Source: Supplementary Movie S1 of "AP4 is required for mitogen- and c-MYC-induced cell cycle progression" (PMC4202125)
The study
The authors use mouse embryonic fibroblasts (MEFs), isolated from day E13.5 embryos, with or without the gene for AP4, a transcription factor induced by c-MYC. They test what AP4 does in the cell cycle when serum-starved cells are given serum again.

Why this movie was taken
To follow living cells of the two genotypes over time after serum is restored. Left window: AP4 +/+ (wild-type) MEFs. Right window: AP4 -/- (knock-out) MEFs. Cells were kept in 0.5% serum for 24 h, then returned to 10% serum. Transmitted-light greyscale images, 20x objective, 37°C, 5% CO2; no fluorescent marker is described. Recording began 6 h after serum was restored and is stated to last 42 h, one picture every 15 min. The file has 182 frames, slightly more than this predicts, so the time of each frame is approximate. No clock or scale bar is visible in the first and last frames.

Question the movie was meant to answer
How do individual cells of each genotype behave after serum is restored, including whether and how they divide, and do the two genotypes differ?

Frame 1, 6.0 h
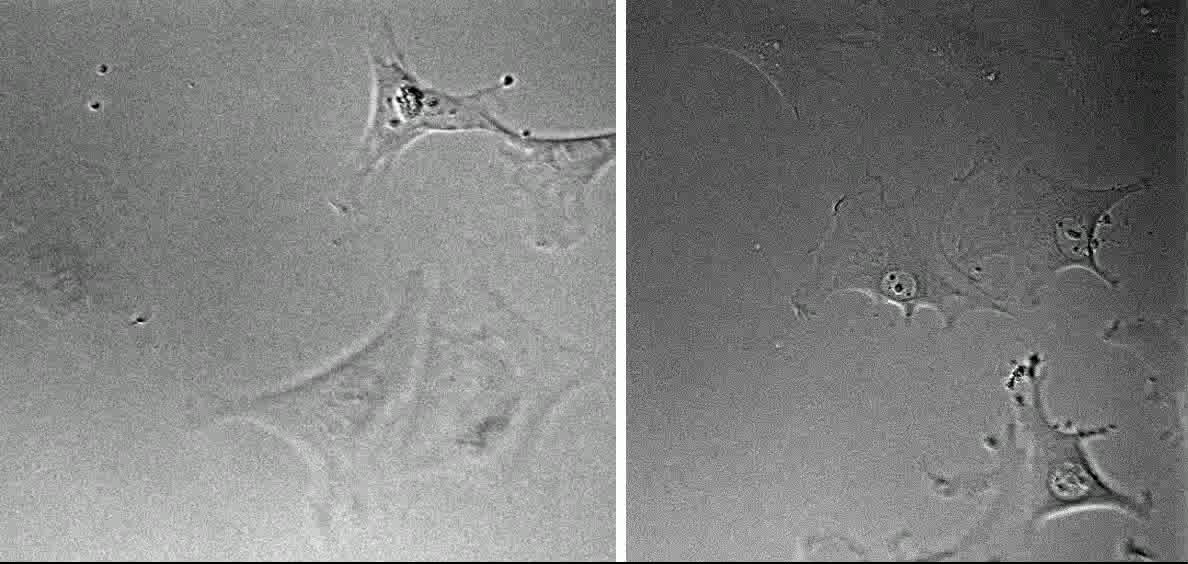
Fibroblasts deprived of serum leave the cycle and rest in a G0-like state. Returning 10% serum reactivates growth-factor receptors and ERK signalling, which induces c-MYC and, downstream, AP4. In other work AP4 represses the CDK inhibitors p21 and p16, and MEFs lacking it age prematurely (PMC7914591), so knock-out cells may keep a brake on cyclin-CDK activity and could enter S phase or mitosis late, or fail to complete division; which of these occurs, if any, is what the movie can test. Without a marker, cell-cycle stage must be read from shape: a dividing fibroblast dismantles its adhesions, rounds up, cleaves and respreads.

Six hours after serum return, the cells of both genotypes look like interphase cells. They are flat and anchored, with concave edges strung between adhesion points, as expected when stress fibres pull against a few attachments, and no cell is rounded or cleaving. Several knock-out cells show an intact nucleus with distinct nucleoli, one in each. Wild-type nuclei are harder to judge because the large lower cells are out of focus; an upper cell carries dense granules near its centre, probably vesicles or lysosomes. Cells are sparse, so contact inhibition should hardly limit them. Most are probably in G0 or G1, since MEFs usually need over 12 h to reach S phase, but starvation may not arrest every cell: one caught in S or G2 would look the same and could enter mitosis much sooner.

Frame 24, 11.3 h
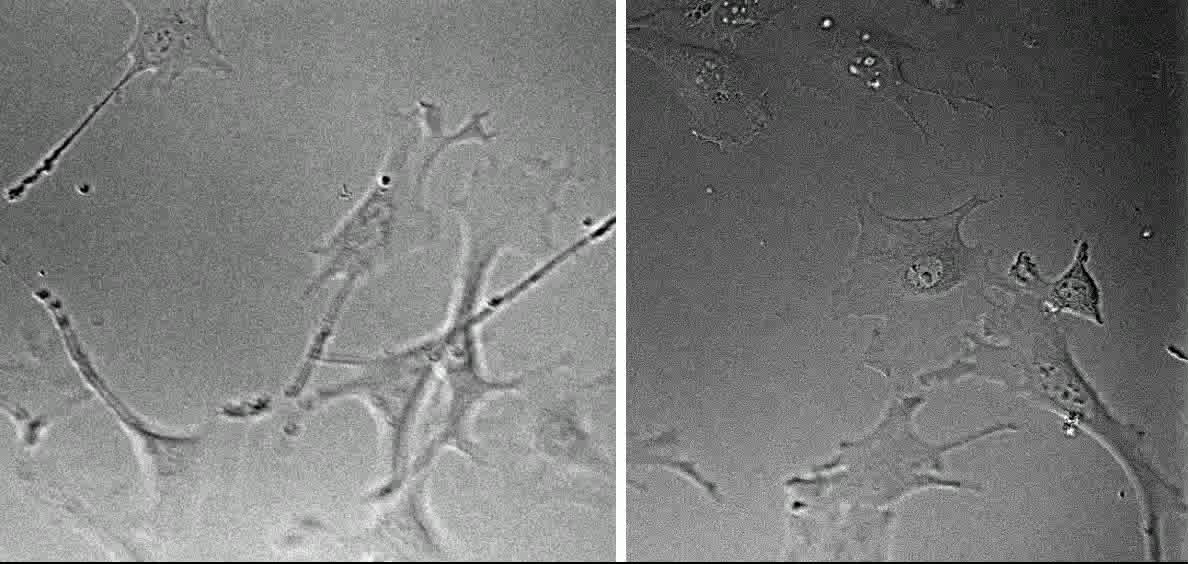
Cells of both genotypes divide within hours of serum return. One wild-type cell pulls in its edges by 9.0 h, is cleft into two touching bodies at 9.2 h, and by 9.7-10.2 h has become two separate crawling cells. The central wild-type cell follows: compact at 9.5 h, two equal lobes at 9.7 h, two respread cells by 10.4-10.9 h. Both keep thin processes stuck to the dish while the body rounds, so these fibroblasts divide without full detachment, and their contractile rings close normally.

A knock-out cell with one nucleus at 6.0 h rounds by 6.2 h, becomes lobed and blebbing at 6.5 h, and spreads as two bodies at 6.7 h. A thin bridge joins them until about 7.4 h, then they part. Cytoplasm can therefore be divided without AP4, but whether each partner received a nucleus is unclear: one returns from the field edge with a crowded cluster of nucleoli, while the other, out of focus, shows no clear nucleus.

Mitosis this soon is too early for a full passage from G0 through S phase, so these cells had probably escaped starvation arrest in S or G2. Other cells crawl, leaving adherent tails; the central knock-out cell stays broad with one nucleus and nucleoli. Bright rounded bodies at the field edge, near 8.8 h in wild-type and 7.9-9.5 h in knock-out, are cut off and could be mitotic.

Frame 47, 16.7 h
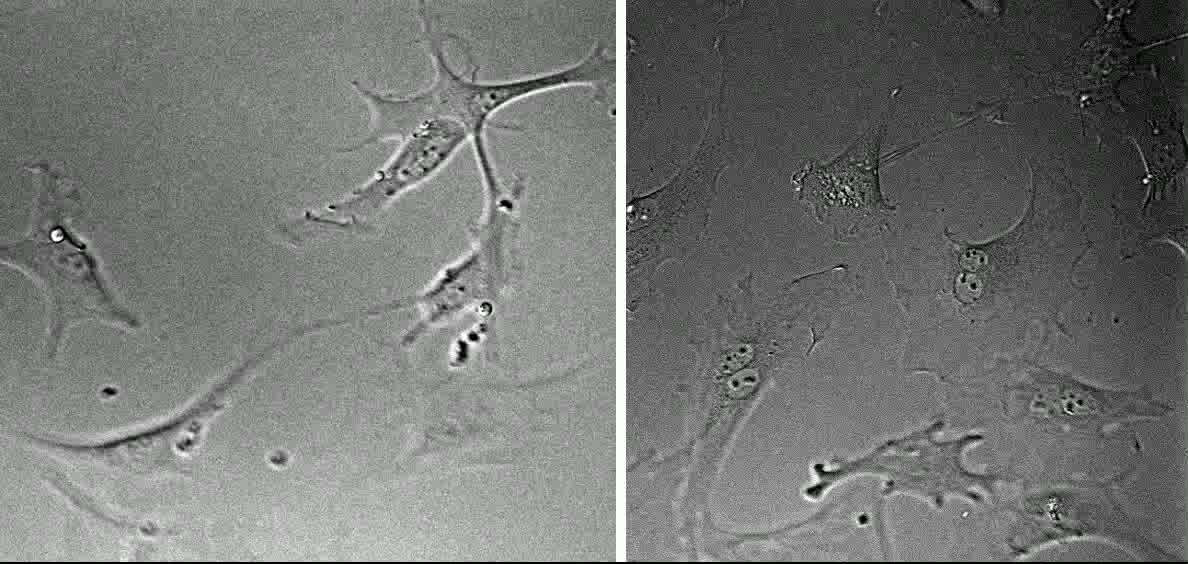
A knock-out fibroblast fails cytokinesis and becomes binucleate. The central cell has a single nucleus at 11.8 h. Its outline disappears by 12.3 h, as expected when the nuclear envelope breaks down, and by 12.5 h the cell is a free, bright sphere. At 12.7 h it is pinched into unequal lobes, but at 13.0 h it is one ball again with a spreading skirt, and by 13.2-13.4 h one broad cell holds two nuclei with re-forming nucleoli. Chromosomes were therefore separated, but the furrow did not finish and probably regressed. Mitotic slippage would give one nucleus, and fusion is excluded because a single cell was followed throughout.

A second knock-out cell rounds at 15.0 h, is two-lobed at 15.3 h and one body again at 15.5 h. A single granular cell then spreads beside the spindle-shaped neighbour it had overlapped, so this is probably another failure, though its nuclei cannot be resolved. At least two further knock-out cells carry paired nuclei by 16.7 h. One entered the field already binucleate; the other, the partner that came back from the edge, shows a clear pair by 12.7 h.

In wild-type cells the visible nuclei look single, and no division is seen here. A long, straight wild-type process beads from about 12 h, breaks apart by 14 h and collapses into clumps, probably an abandoned tail whose membrane pearls once its cytoskeletal support is lost.

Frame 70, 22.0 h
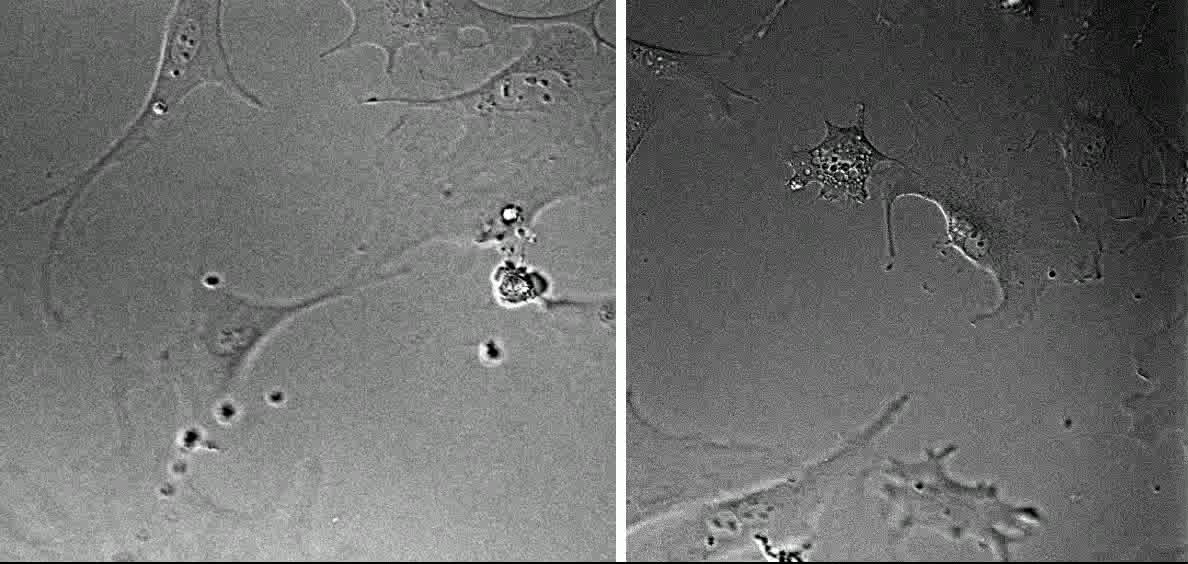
By 22 h a wild-type cell is collapsing and is more likely dying than dividing. It is already compact and thick at 19.5-20.2 h, lies as a dense, granular, elongated body until 21.5 h, then collapses within one frame to a bright, lobed ball by 21.8 h. The slow onset and irregular, bleb-like surface fit apoptosis better than the rapid, smooth rounding and equal cleft of the earlier wild-type divisions; two respreading daughters would reverse that reading.

Another wild-type cell draws away from its neighbour along a thinning process. This is migration, not cytokinesis: both cells existed beforehand, and its single large nucleus keeps its nucleoli. Another process beads into droplets while the nearby cell stays spread, supporting the abandoned-tail reading.

The central knock-out cell keeps the two nuclei it gained at 13.2 h, touching and with nucleoli, through 21.8 h. They are no longer a telophase pair about to be separated: more than eight hours have passed with no second attempt at cleavage, so the failure is permanent. A contraction at 22.0 h partly hides the pair. Another binucleate knock-out cell crawls away with its nuclei still together, so such cells remain motile. Some knock-out cells are packed with vesicles, probably lysosomes or macropinosomes, possibly reflecting stress.

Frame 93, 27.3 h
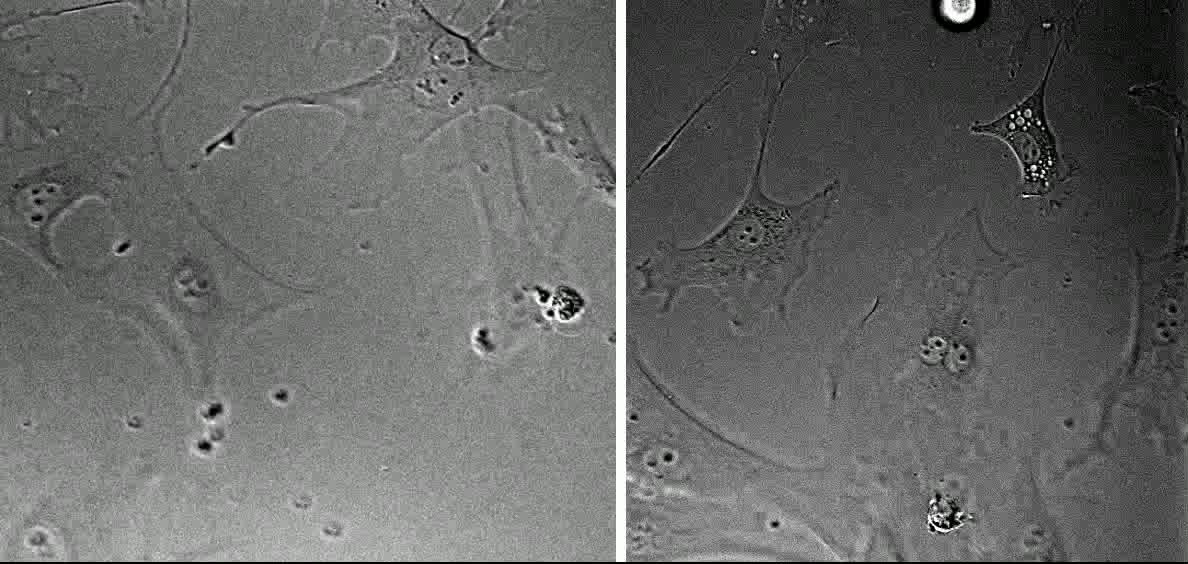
The wild-type cell left in doubt at 22 h has most likely died. Its body shrinks into a granular ball by 22.9-23.9 h and stays a small clump until 27.3 h, with no daughters respreading, which fits apoptosis rather than mitosis. A knock-out cell follows a similar course: it is ruffled but spread at 22.0 h, collapses within about an hour, leaving thin retraction fibres, then remains a ragged, bright remnant. This cell appears to be one of the two bodies made by the early knock-out mitosis, the one in which no nucleus was clear; if it was a cytoplast without a nucleus, its death would follow naturally, but that is a guess. Death occurs in both genotypes, perhaps as a cost of starvation or sparse culture.

The central knock-out cell respreads and again shows its two nuclei with nucleoli. The pair turns together as the cell crawls, as expected in one shared cytoplasm. A second binucleate knock-out cell crawls in by 24.6 h. The vesicle-packed knock-out cell also respreads by 22.9 h around a single nucleus, so its contraction was reversible and knock-out cells are not all binucleate.

No cell in full view divides; a round knock-out body at the field edge from 27.1 h is cut off and could be mitotic. Wild-type nuclei are mostly single; one crowded group of dark spots at 27.3 h could be a pair but also nucleoli beside vesicles.

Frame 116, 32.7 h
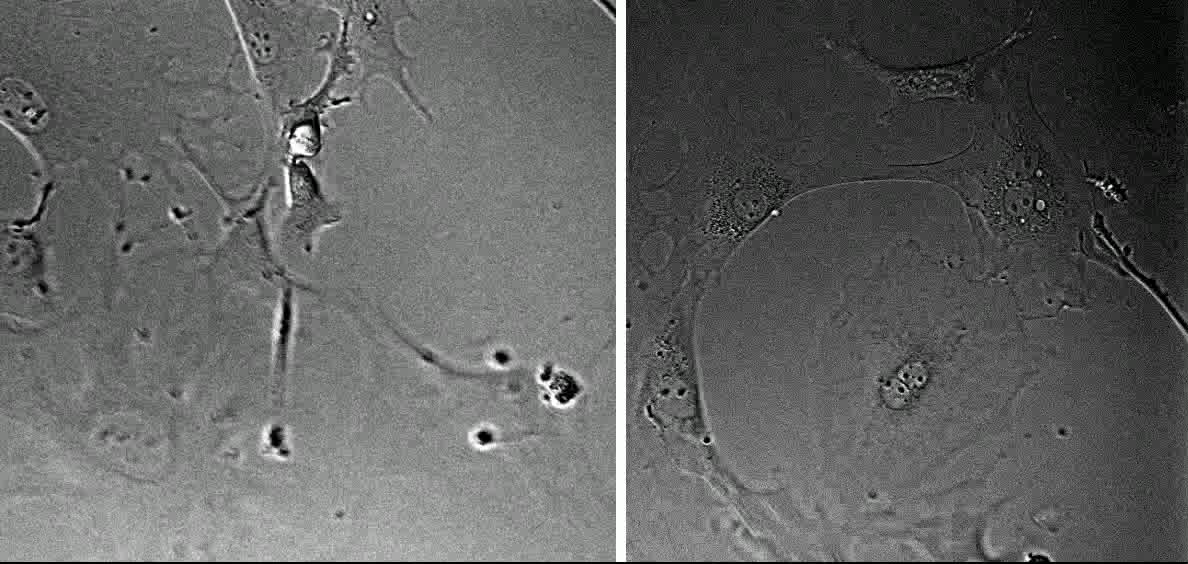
Two wild-type fibroblasts enter mitosis and cleave. The first narrows to a spindle at 30.1 h, rounds on a thin tether by 30.8 h and is a smooth, bright sphere at 31.1 h. At 31.3 h it is cleft into two similar bodies, and by 31.5-32.0 h these have moved apart and respread, joined at first by a stretched bridge. The second, a neighbour with one large nucleus, contracts around that nucleus at 32.0 h, hides it in a dense body at 32.2 h, is waisted at 32.5 h, and at 32.7 h is a bright body beside a darker, already spreading one. Rounding to cleavage takes about half an hour each time, and the equal lobes, furrow and respreading pair together distinguish this from the contractions of crawling cells. The contractile ring therefore closes normally in these AP4-containing cells.

A departing wild-type cell leaves a tail that separates by about 30.1 h and contracts into a droplet by 31.8 h, directly supporting the abandoned-tail reading.

The central knock-out cell spreads into a broad, thin sheet while its paired nuclei rotate together, keeping their nucleoli. It remains in interphase and strongly adherent, so two nuclei do not prevent spreading. A vesicle-rich knock-out cell entering the field at 28.7 h also shows two nuclei from 29.0 h, while a granular neighbour has one.

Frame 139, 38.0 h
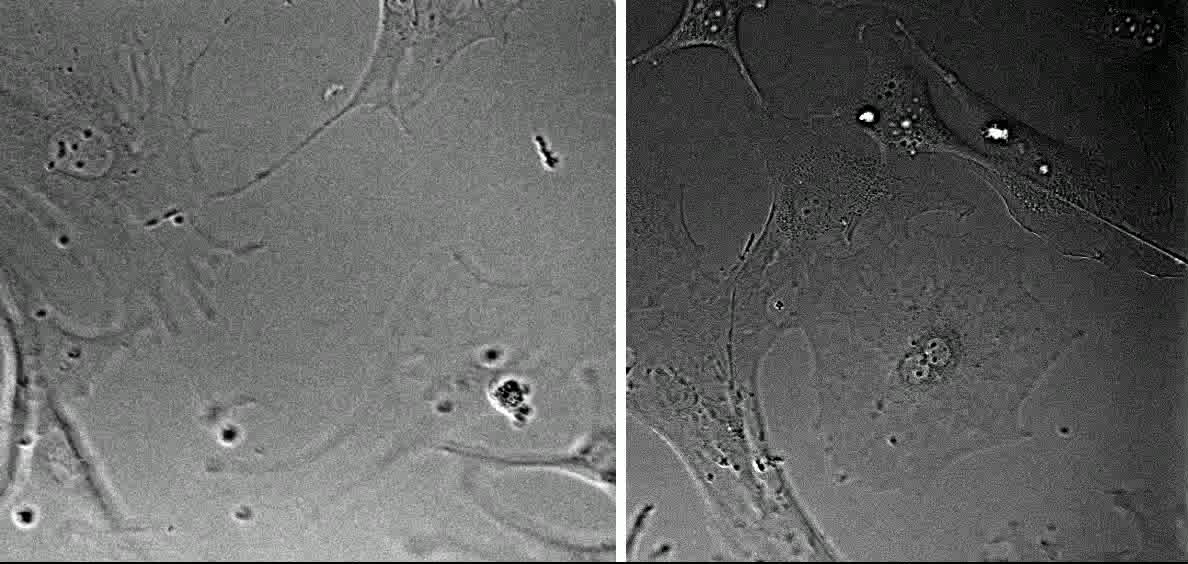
The wild-type pair from 32.7 h separates, completing that division. By 32.9-33.1 h both daughters are spread and moving in opposite directions. One probably retracts along its branch and is compact by 33.6 h, becomes a spindle by 34.5 h, and by 35.2 h is a small, spread, crawling cell with what looks like one nucleus, as expected of a daughter in early G1.

The central knock-out cell keeps its touching, rotating nuclei and their nucleoli to 38.0 h, remaining spread and apparently in interphase a day after its own cytokinesis failed. A second pair near the edge suggests another binucleate cell.

Another knock-out cell may attempt mitosis. It contracts to a dense triangle with no visible nucleus at 34.3 h; at 34.5 h a bright, two-lobed body lies against a darker spindle-shaped part, and the body blebs at 34.8 h. By 35.0-35.2 h flat, overlapping cytoplasm covers the area. The speed and lobed form fit mitosis with late-cytokinesis blebbing, but crowded processes hide whether one cell or two result.

Bright clumps of uncertain origin shift with crawling knock-out neighbours, so they may be stuck to them or being engulfed.

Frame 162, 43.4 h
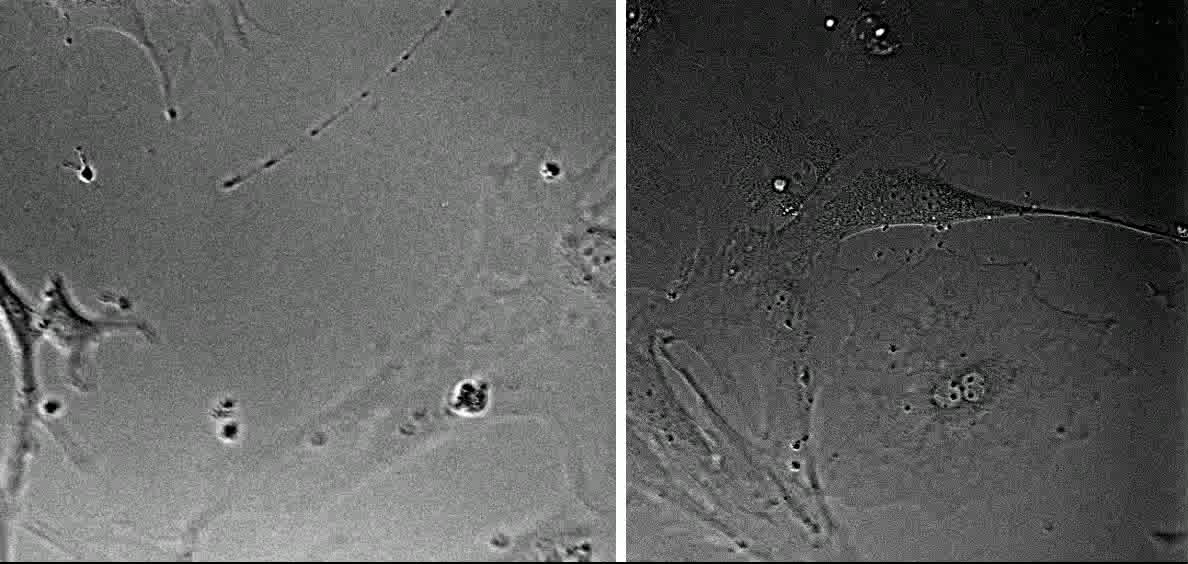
Another wild-type fibroblast divides. The cell is flat and triangular with one nucleus at 40.8 h, narrows by 41.5 h, and still shows nucleoli at 42.2 h. It draws into a compact body on taut processes at 42.4 h, is a smooth, rounded mass at 42.7 h, and at 42.9 h is cleft into two touching rounded bodies. By 43.1-43.4 h the body farther inside the field puts out ruffles and branched protrusions, while the other lies against the field edge. The nucleus is hidden only minutes before a furrow appears, and both lobes respread, so this is mitosis with closing cytokinesis rather than a contraction of a crawling cell.

Another wild-type cell crawls out of view while its process stays anchored at the tip. The process thins, then forms regular beads by 42.4-43.4 h, as expected when a tensioned membrane tube loses cytoskeletal support.

The central knock-out cell keeps two nucleolated nuclei, which turn and shift slightly apart and together without cleavage. About 30 h after it became binucleate it shows no sign of re-entering mitosis; whether it replicates DNA cannot be seen. Its vesicle-rich neighbour remains motile.

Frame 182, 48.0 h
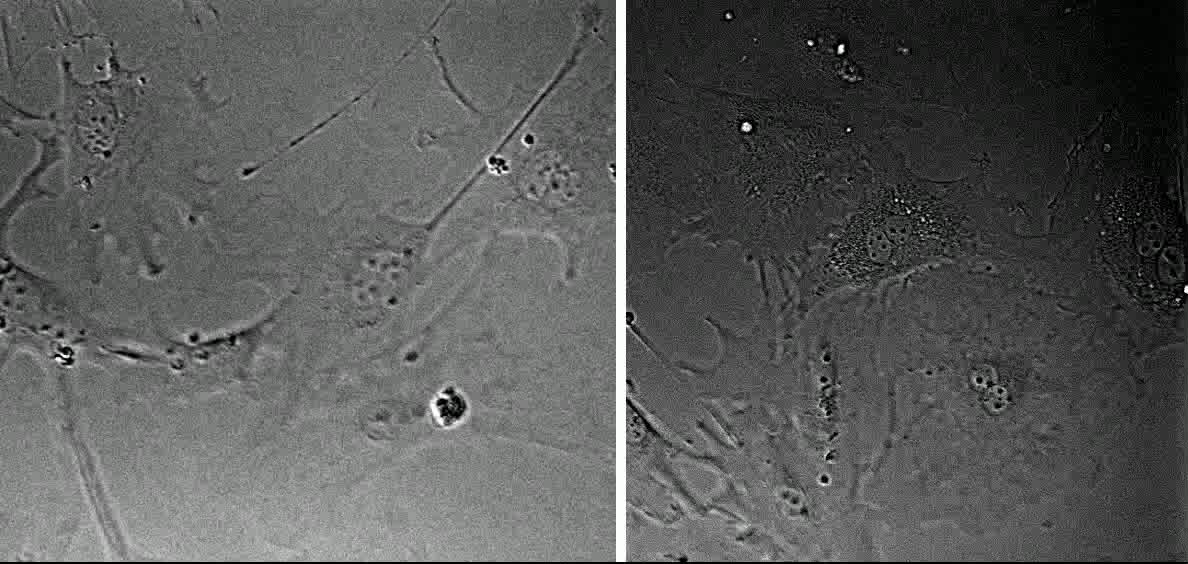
The genotype contrast holds to the end: several knock-out cells keep two nuclei, while wild-type cells in clear view have one. The wild-type daughter born at 42.9 h draws away from its sister and is free by 44.3 h, then crawls as a small, independent cell. Its nucleus is hard to see in poor focus, but its origin from a cleft, rounded cell makes a daughter far likelier than a cytoplasmic fragment. Other wild-type cells crawl in with single nuclei rich in nucleoli. One reverses direction, its former front thinning into a tail by 47.3 h.

The vesicle-rich knock-out cell retracts its long tail by 44.1 h, and as it respreads two nucleolated nuclei appear, staying together from 45.7 to 48.0 h. It may be the vesicle-rich binucleate cell seen at 29-32 h, though crossings prevent certain tracking. The central pair persists and turns, nearly 35 h after its failed cytokinesis, and a third binucleate cell enters at the edge.

Excess p21 could hold such cells in G1, though that is a guess: in MEFs made binucleate with blebbistatin, a G1 arrest required p53 and p21, but its authors blamed damage from the treatment rather than the two nuclei (PMC554097).

No cell starts a new division in these last hours.

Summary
Returned serum probably restarts growth-factor signalling through ERK and c-MYC, which induces AP4 in wild-type cells, and promotes the Rac-driven protrusion and Rho-driven contraction that underlie the crawling here. At 6 h cells of both genotypes looked like interphase cells with single nuclei where clear. Wild-type cells then divided in full: five cleavages, at about 9.2, 9.7, 31.3, 32.5-32.7 and 42.9 h, each went from contraction or rounding to two lobes and then two separate bodies that respread.

Knock-out cells also entered mitosis. One split into two bodies joined by a thin bridge at 6.7-7.4 h. The central cell rounded at 12.5 h, became lobed at 12.7 h, drew back into one ball at 13.0 h and respread with two nuclei by 13.2 h. Another rounded and became lobed at 15.0-15.3 h but gave one spread cell, and a possible mitosis at 34.5 h was unresolved. The central pair stayed together to 48.0 h, turning and keeping its nucleoli while the cell spread and crawled. Several other knock-out cells were binucleate. A wild-type and a knock-out cell collapsed between about 22 and 24 h and probably died.

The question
Largely yes for how they divide, not for timing. Wild-type cells seen in mitosis completed cytokinesis and gave two daughters (9.2, 9.7, 31.3, 32.7 and 42.9 h). A knock-out cell separated its chromosomes but failed to divide its cytoplasm, leaving two nuclei in one cell (12.5-13.2 h), and a second probably failed too (15.0-15.7 h). Loss of AP4 is therefore associated with failed cytokinesis, although the split at 6.7 h shows that the cytoplasm can still divide. With five clear divisions against three, one field per genotype and no rescue, the movie cannot show that AP4 loss is the cause. Other MEF cultures become binucleate spontaneously, mostly by cytokinesis failure (PMC13147676), so a difference between cell isolates is possible. Divisions at 6-13 h probably came from cells that had escaped starvation arrest, and cells moved in and out of view, so re-entry timing and proliferation cannot be compared. Nothing here reports p21.

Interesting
First, the central knock-out cell was pinched into lobes before becoming one ball again (12.7-13.0 h), and its two nuclei then stayed close for nearly 35 h. The furrow probably formed and regressed, and microtubules, dynein and a shared centrosome cluster may hold the pair together. I am confident of the failure and the pairing, not the mechanisms; image myosin II, anillin and centrosomes through division, then re-express AP4.

Second, late wild-type nuclei look large, with many dark spots, whereas each nucleus of the central knock-out pair has only a few nucleoli (48.0 h). The spots could be nucleoli or mouse chromocentres, and the nuclei could be tetraploid, so single nuclei need not mean normal ploidy. Confidence is low because focus differs and scale is unstated. Measure DNA content and stain fibrillarin in both genotypes.

Third, one knock-out cell fills with large vesicles (27.3 h), yet vesicle-rich cells remain motile. This could be macropinocytosis after serum return, or lysosomal stress. The vesicles are clear, but a link to AP4 is a guess. Compare fluorescent dextran uptake and LAMP1 staining across genotypes, then re-express AP4.

